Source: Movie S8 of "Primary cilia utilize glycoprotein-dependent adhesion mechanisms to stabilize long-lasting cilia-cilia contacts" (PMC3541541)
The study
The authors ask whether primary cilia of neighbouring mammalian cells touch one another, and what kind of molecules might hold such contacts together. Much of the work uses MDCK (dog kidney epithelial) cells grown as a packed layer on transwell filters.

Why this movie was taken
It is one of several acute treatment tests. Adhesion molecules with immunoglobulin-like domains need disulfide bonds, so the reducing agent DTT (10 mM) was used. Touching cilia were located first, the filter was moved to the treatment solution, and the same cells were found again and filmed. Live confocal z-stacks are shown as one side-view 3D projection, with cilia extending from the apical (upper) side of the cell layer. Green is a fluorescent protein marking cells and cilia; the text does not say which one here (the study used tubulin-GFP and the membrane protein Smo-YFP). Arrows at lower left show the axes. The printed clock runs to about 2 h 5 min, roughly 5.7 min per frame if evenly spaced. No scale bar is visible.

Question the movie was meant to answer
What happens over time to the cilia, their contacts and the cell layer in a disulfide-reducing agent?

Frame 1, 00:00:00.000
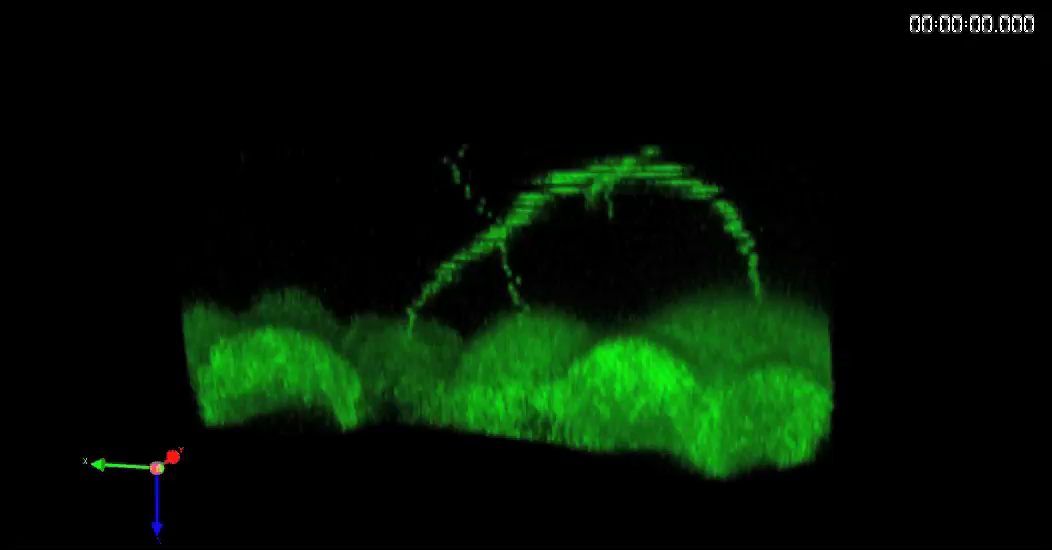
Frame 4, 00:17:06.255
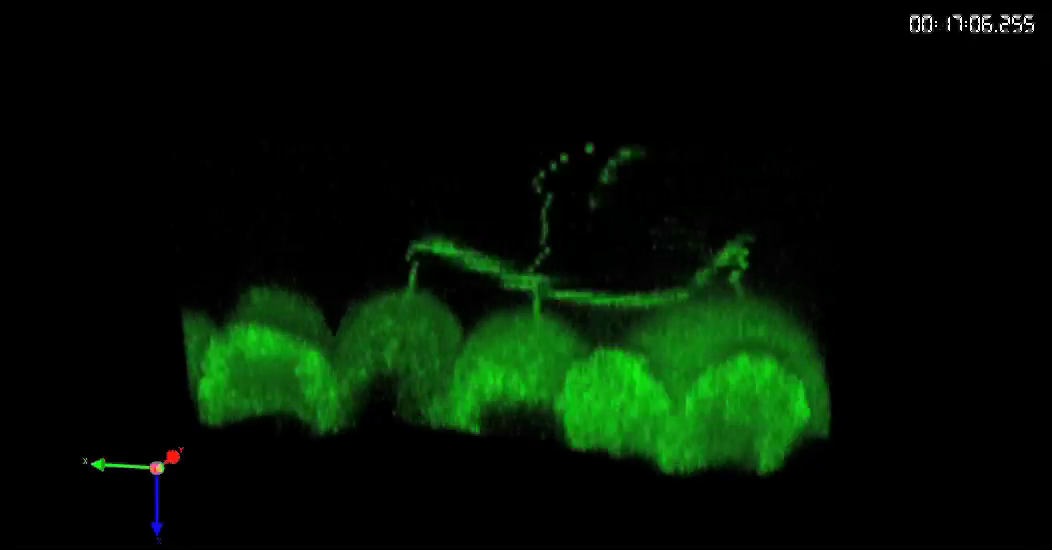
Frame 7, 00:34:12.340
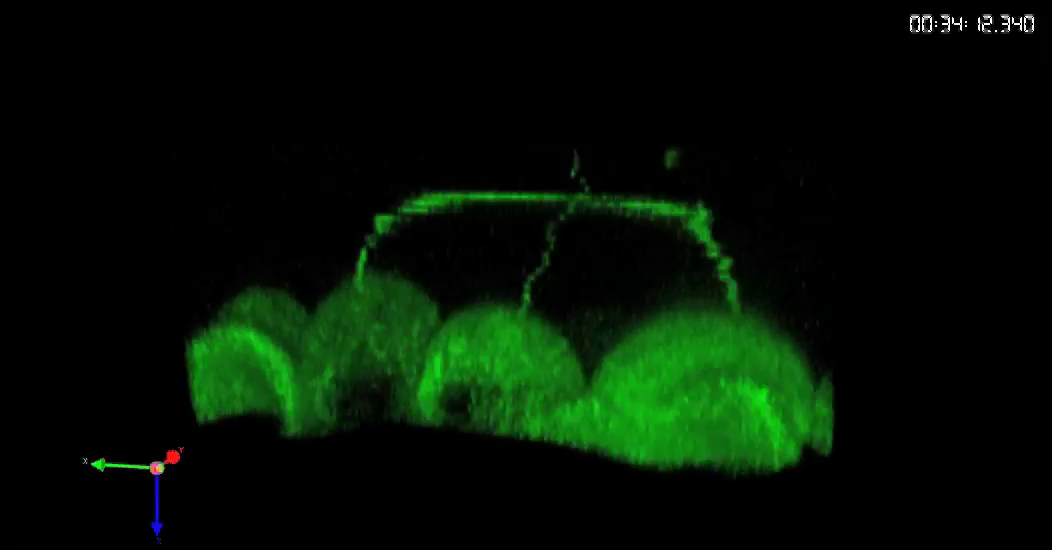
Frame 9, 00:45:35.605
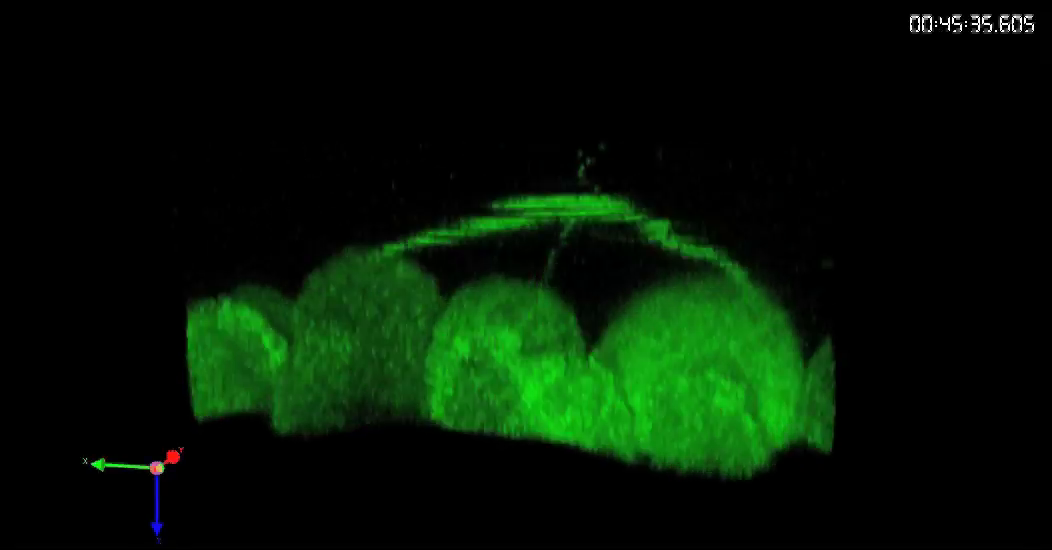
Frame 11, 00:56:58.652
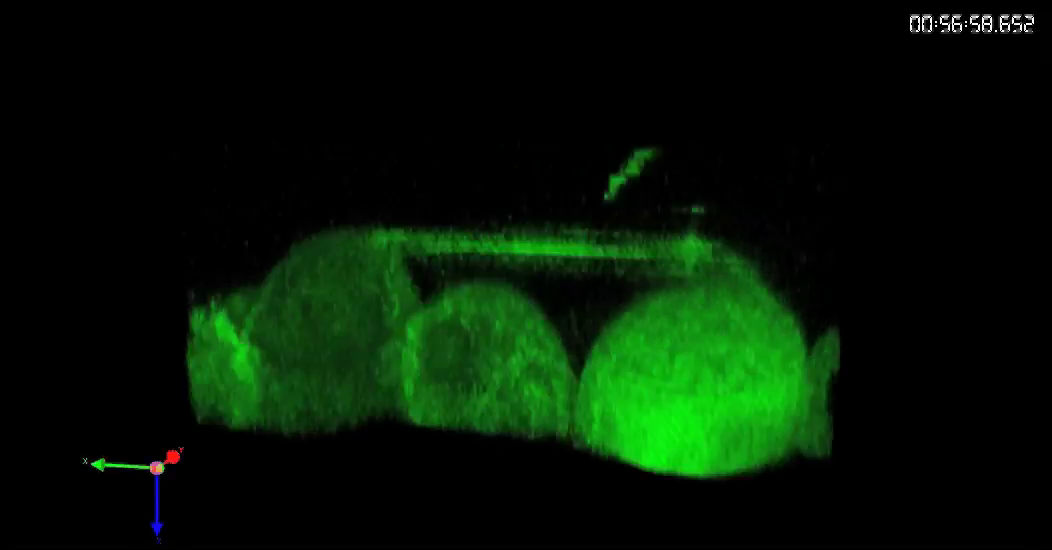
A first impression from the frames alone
The span meets short upright bases at sharp corners, with overhangs and a bright node. Frames: in frames 3-4 a sagging span joins short, near-vertical bases at abrupt corners. Its left end overshoots the base in frame 3. The bright cell's corner is forked in frame 4, triangular in frame 5 and T-shaped in frame 6. Inference: each corner may be where one cilium's tip ends near the other's base, implying antiparallel contact along almost the full length. Alternatives are a stiffer proximal ciliary segment with a flexible distal part, or a separate strand or membrane tube strung between two short cilia. A simple tip-to-tip contact does not easily explain overhangs at corners.

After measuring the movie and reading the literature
Bridge corners fit two overlapping cilia
The bridge between two kidney cells often turns sharply from short upright posts into a flat span, which fits the source paper's own model of two cilia stuck side by side and pointing opposite ways, but one-colour images cannot show where either cilium ends.

What is untested comes first. This movie has one colour and one bridge, so where each cilium ends cannot be read from it, and no raw slices or fast volumes exist to remove motion. The only available check for overlap reaching both corners, a brightness step there, came out negative.

Primary cilia of packed MDCK cells join above the cell layer, and here a bridge links a left cell to a bright right cell. Sharp corners are seen in 6 of 10 end-frames between frames 3 and 7 (right 4 of 5, left 2 of 5), with turns of 86-121 degrees; the other four turn by 26-68 degrees. Frames 1-2 give 0 of 4 by the same hand-placed measure. Clear overhangs occur in 2 of 10 end-frames, and the right node in frame 6 is bright. Each overhang is about one optical slice high. Motion is therefore a live rival, but filaments moved under 5 pixels in all 4 tracks from frames 3-5, which speaks against it for the 17-pixel overhang in frame 3. I leave the overhangs undecided, and the fork, triangle and T never repeat.

Antiparallel overlap is shown elsewhere in this cell type, in small numbers. In the one two-colour bridge, movie S5, one cilium starts beside the other's base and overlaps it for about 60% of the bridge; bleed-through controls were near zero at both bases. The untreated S2 bridge has a corner at one end and two strands near the other, so corners do not require DTT. EGTA movie S6 has sharp bends from above, while both S1 bridges are smooth arcs. Here, in one release event, a strand of about 54-65% of the earlier bridge length stays with the bright cell. Substantial overlap is likely for this bridge; near-full overlap is not, because S2 strands separate only near one end and frame 6 shows no doubling over the left base. A basal hinge, known for single cilia, may help form the corners; stiffness was not measured.

The idea is already in the source paper. Figure 3A draws upright bases, corners, antiparallel overlap and an overhanging tip, and Figures 3B, 3E and 6 develop it, although the Discussion lists 3E as a point contact. Figure 4B shows this movie but comments only on persistence. What is left as new is a description of corner shapes in one bridge. Interest is low.

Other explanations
1. Slice-to-slice motion makes overhangs, fork, triangle and T (about 50% for these details, not for the turns). For: one-slice height, no shape repeats. Against: 4 of 4 tracks in frames 3-5 moved under 5 px, less than the 17-px overhang of frame 3. Fast volumes or raw slices are needed and are not available.
2. Stiff base or basal hinge (about 40% as a contributor, compatible with overlap). For: upright bases beside a span that changes curvature; hinged or kinked bending of single cilia is reported (PMC3555858). Against: 4 of 10 end-frames lack the sharp turn; stiffness untested.
3. Tip-to-tip contact near mid-span (about 10%). Against: S5 and S2 overlap, strand of more than half the bridge after release. Not excluded by colour here.
4. One bent cilium or fused cilia (about 5%). The paper argues against both; not tested on this bridge.
5. Membrane tube between two short cilia (about 5%). Against: in S5 each colour runs from base into span; in S2 a tubulin-GFP bridge looks alike. Membrane and axoneme labels are needed.

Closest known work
Nearest: PMC3541541 (source, opened). Same cells and same antiparallel overlap, drawn with corners and overhang. Left as new: only a description of the corner shapes in one DTT bridge.
PMC3541542 (opened): commentary; contact first, then zipping; no corner detail.
PMC3555858 (opened): abstract on hinged or kinked bending of single cilia, no contacts.
PMC13732483 (not opened; search entry only): interciliary contacts in a C. elegans sense organ.

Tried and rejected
Brightness step from one to two strands along the span (frames 3, 5, 6, 10): no consistent step at the corners; frames 7 and 13 discarded because ridge following failed. Span/base brightness as strand count: rejected, axial blur, and frame 6 disagrees with frame 3. My earlier wording that filaments in frames 1, 2 and 7 generally jump was too broad: the free cilium in frame 7 moved only 3.6 px, and frames 3-5 were quiet. A 9-px step above the span in frame 3 is near threshold and not used. Strand length in frame 19 is too low in contrast to use. No calibrated pixel size, so no lengths in micrometres.

